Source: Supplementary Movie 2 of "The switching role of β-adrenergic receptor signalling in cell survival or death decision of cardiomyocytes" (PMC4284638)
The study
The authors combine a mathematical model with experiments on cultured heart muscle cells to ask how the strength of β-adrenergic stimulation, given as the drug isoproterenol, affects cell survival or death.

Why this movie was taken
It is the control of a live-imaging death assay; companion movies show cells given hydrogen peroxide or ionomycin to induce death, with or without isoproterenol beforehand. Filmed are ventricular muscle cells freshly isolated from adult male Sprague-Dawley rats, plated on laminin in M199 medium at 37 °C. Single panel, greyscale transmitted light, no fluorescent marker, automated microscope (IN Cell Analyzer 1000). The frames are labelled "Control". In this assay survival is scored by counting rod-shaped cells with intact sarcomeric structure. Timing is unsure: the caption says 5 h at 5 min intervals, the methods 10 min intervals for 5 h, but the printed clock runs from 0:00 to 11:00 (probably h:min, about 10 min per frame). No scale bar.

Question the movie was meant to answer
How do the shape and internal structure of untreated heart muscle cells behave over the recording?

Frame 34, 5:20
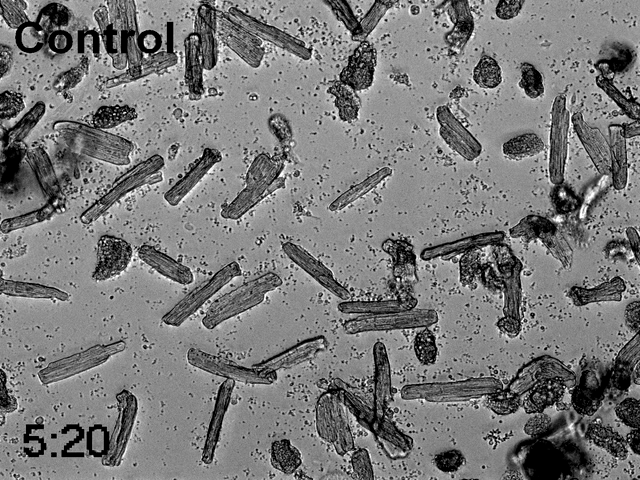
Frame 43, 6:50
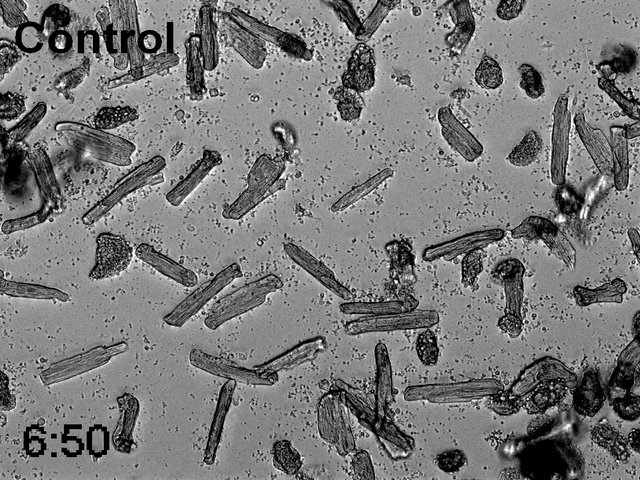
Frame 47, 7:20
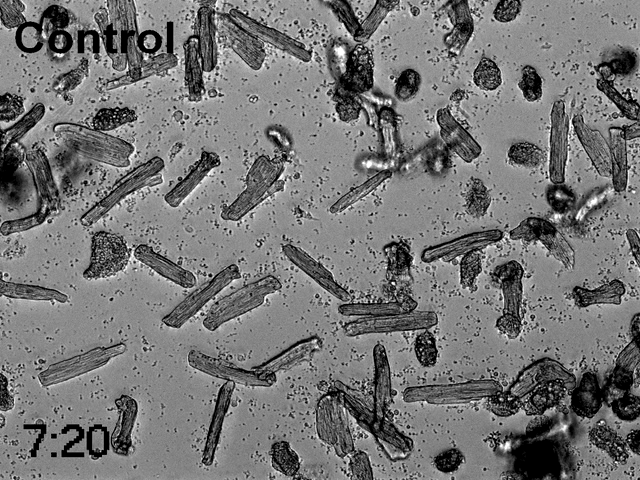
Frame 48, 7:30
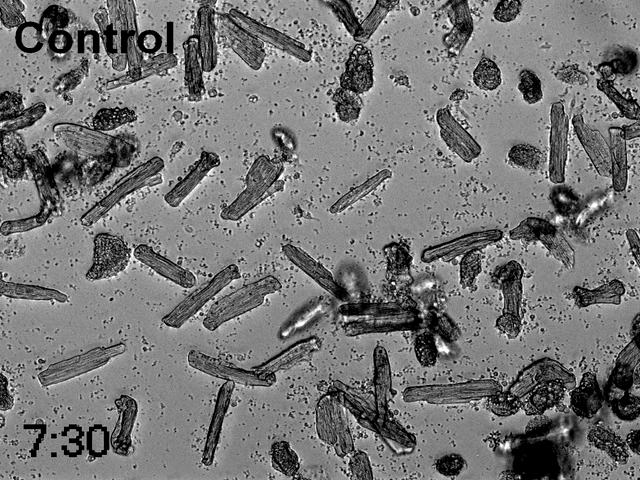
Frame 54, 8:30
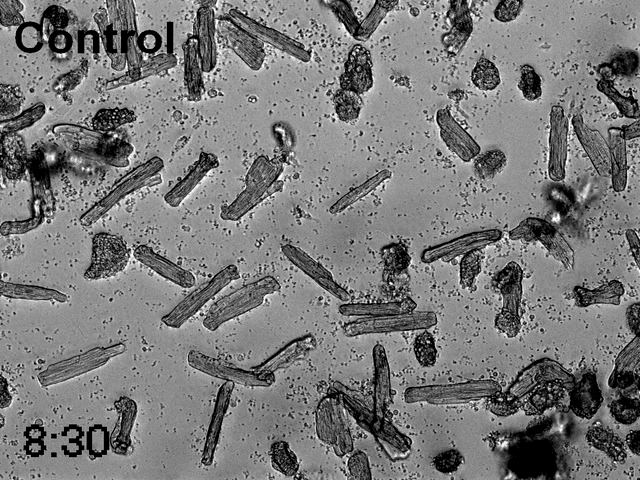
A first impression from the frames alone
Reversible contractions are noticed only after five hours and cluster near the end. Five reversible shortenings were noted, none before 5:20 and three from 9:50 onward; a sixth shortening at 11:00 has no later frame. A normal twitch lasts well under a second or so, so catching it in a snapshot every ten minutes should be rare. Repeated captures imply that some cells contract often, or that each contraction lasts much longer than a twitch. A late increase could report growing calcium load and spontaneous calcium release in cells that still look healthy, so it could be an early sign of failure. The count is small and early events may have been missed.

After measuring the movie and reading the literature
Resting heart cells twitch throughout, not just late
In this one control movie, 5 of 13 brief reversible shortenings of untreated rat heart muscle cells fall before the five-hour mark, so the reported late start came from missed early events; a small rise in the last hour or so cannot be ruled out.

Unpaced adult heart cells sometimes contract on their own. The first reader saw five rods shorten and recover in this control movie, none before 5:20, and asked whether a late rise marks growing calcium load. Calcium and contraction duration cannot be tested here, and no second untreated movie at this interval was examined.

The contractions are real. In close-ups each rod is shorter, usually for one sampled frame, with its interior texture carried along, while neighbours stay still and sharp. Both ends of 37 rods were tracked through the 67 non-repeated frames. The named events measure 7 to 16%, against end-to-end noise mostly of 0.1 to 0.2 pixels. The 11:00 shortening has no later frame to show recovery.

The late start is not real. Five of 13 events, in 9 of 37 rods, fall in the first 33 frames. The rod noted at 5:20 is already short at 0:00 and again at 1:20, and the broad cluster cell contracts near 4:20. Two more, at 0:30 and 0:50, are weaker. The split of five and eight fits an even spread (binomial p=0.36, KS p=0.45). Against that, four of 13 lie in the last eight frames (p=0.062; 0.047 without the weakest event; about 0.035 without both weak ones). That window was picked after seeing the data, so a modest late rise remains possible.

The number of captures does not demand unusual contractions. Thirteen in 2449 cell-frames is 0.53%; if a visible shortening lasts half a second to a second, that is one per cell every 1.5 to 3 minutes (inference). Two cells supply six events. One cell looks short in two successive frames. Four of nine contractors ended within 3% of their starting length; three shortened slowly by 9 to 11%, which could suit a failure reading.

In the 10 nM isoproterenol plus peroxide movie one cell is caught three times. Peroxide alone and ionomycin gave no clear event, where six or seven would be expected at the control rate; hits viewed were mostly collapse or detachment, and some small ones were not viewed.

The source paper scores survival from rod shape and, in the passages and figure examined, does not report spontaneous contraction. PMC4760411 counts such contractions in unstimulated adult mouse myocytes in M199 and separates them from hypercontracture; PMC10103858 uses their rate in rat cells.

Seen: reversible shortenings from start to end of this movie. Untested: calcium release as the cause, and duration. Not supported: onset after five hours, or a failure signal.

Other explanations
Late rise from growing calcium load, an early sign of failure (about 12%): for, 4 of 13 events in the last eight frames (p=0.062; 0.047 or about 0.035 when weak early events are dropped; post hoc), and 3 contractors shortened slowly by 9-11% over the movie (rod by label, broad upper-right rod, broad pair member). Against, 5 of 13 events fall in f1-33, KS p=0.45, and 4 of 9 contractors end within 3% of starting length; the other two changed -5% and -7%. Contractors were not compared statistically with non-contractors for later collapse.
Contractions lasting minutes (about 5%, not exclusive): only 1 of 13 (f63-64) spans two sampled frames, and may be two captures or slow relaxation. Seconds-long contractions cannot be excluded.
Registration, focus or debris artefact for the set as a whole (under 2%): neighbours unmoved and sharp, ends move in with interior texture. Debris hits (such as f5, left oval cell) were excluded. The spade (f4) and vertical rod (f6) are the least secure.
Passive pulling: explains the clu_diag hits at f27 and f39 (excluded), not free-lying rods.

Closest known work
PMC4760411 (passages opened), nearest: isolated adult mouse ventricular myocytes in M199; spontaneous contractions counted by 1-min video about 2 h after plating, defined as immediate return to original length, separate from hypercontracture; reduced by blebbistatin or BDM. Same: unstimulated plated adult ventricular cells, reversible shortening versus collapse. Differs: mouse, real-time video, no hours-long time course of contraction. Left as new: only a snapshot count over 11 h in one rat movie, no new phenomenon.
PMC10103858 (passages opened): rat cardiomyocytes, spontaneous contractions per minute as a pro-arrhythmic index. Differs: acute measurement.
PMC5852542 (abstract opening only, a check, not opened): spontaneous calcium waves in rat ventricular myocytes under modest calcium overload.

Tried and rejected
Affine whole-strip fitting missed three known events at its threshold and was replaced by end-patch tracking, which recovers all six of the reader's events. Tracker hits from debris, overlap and passive pulling were rejected by eye. A first batch on the other movies returned nothing and was rerun. The list of 13 was curated by one observer who knew the frame numbers, not blind; repeated events in one cell are not independent, so the p values are approximate. Side note, unrelated to the finding: in Supplementary Movie 1 the 'Control' and 'ISO 1 uM' panels match at zero shift, r about 0.90 at three times, versus 0.07 or less for every other panel pair; they look like the same recording, cause unknown.

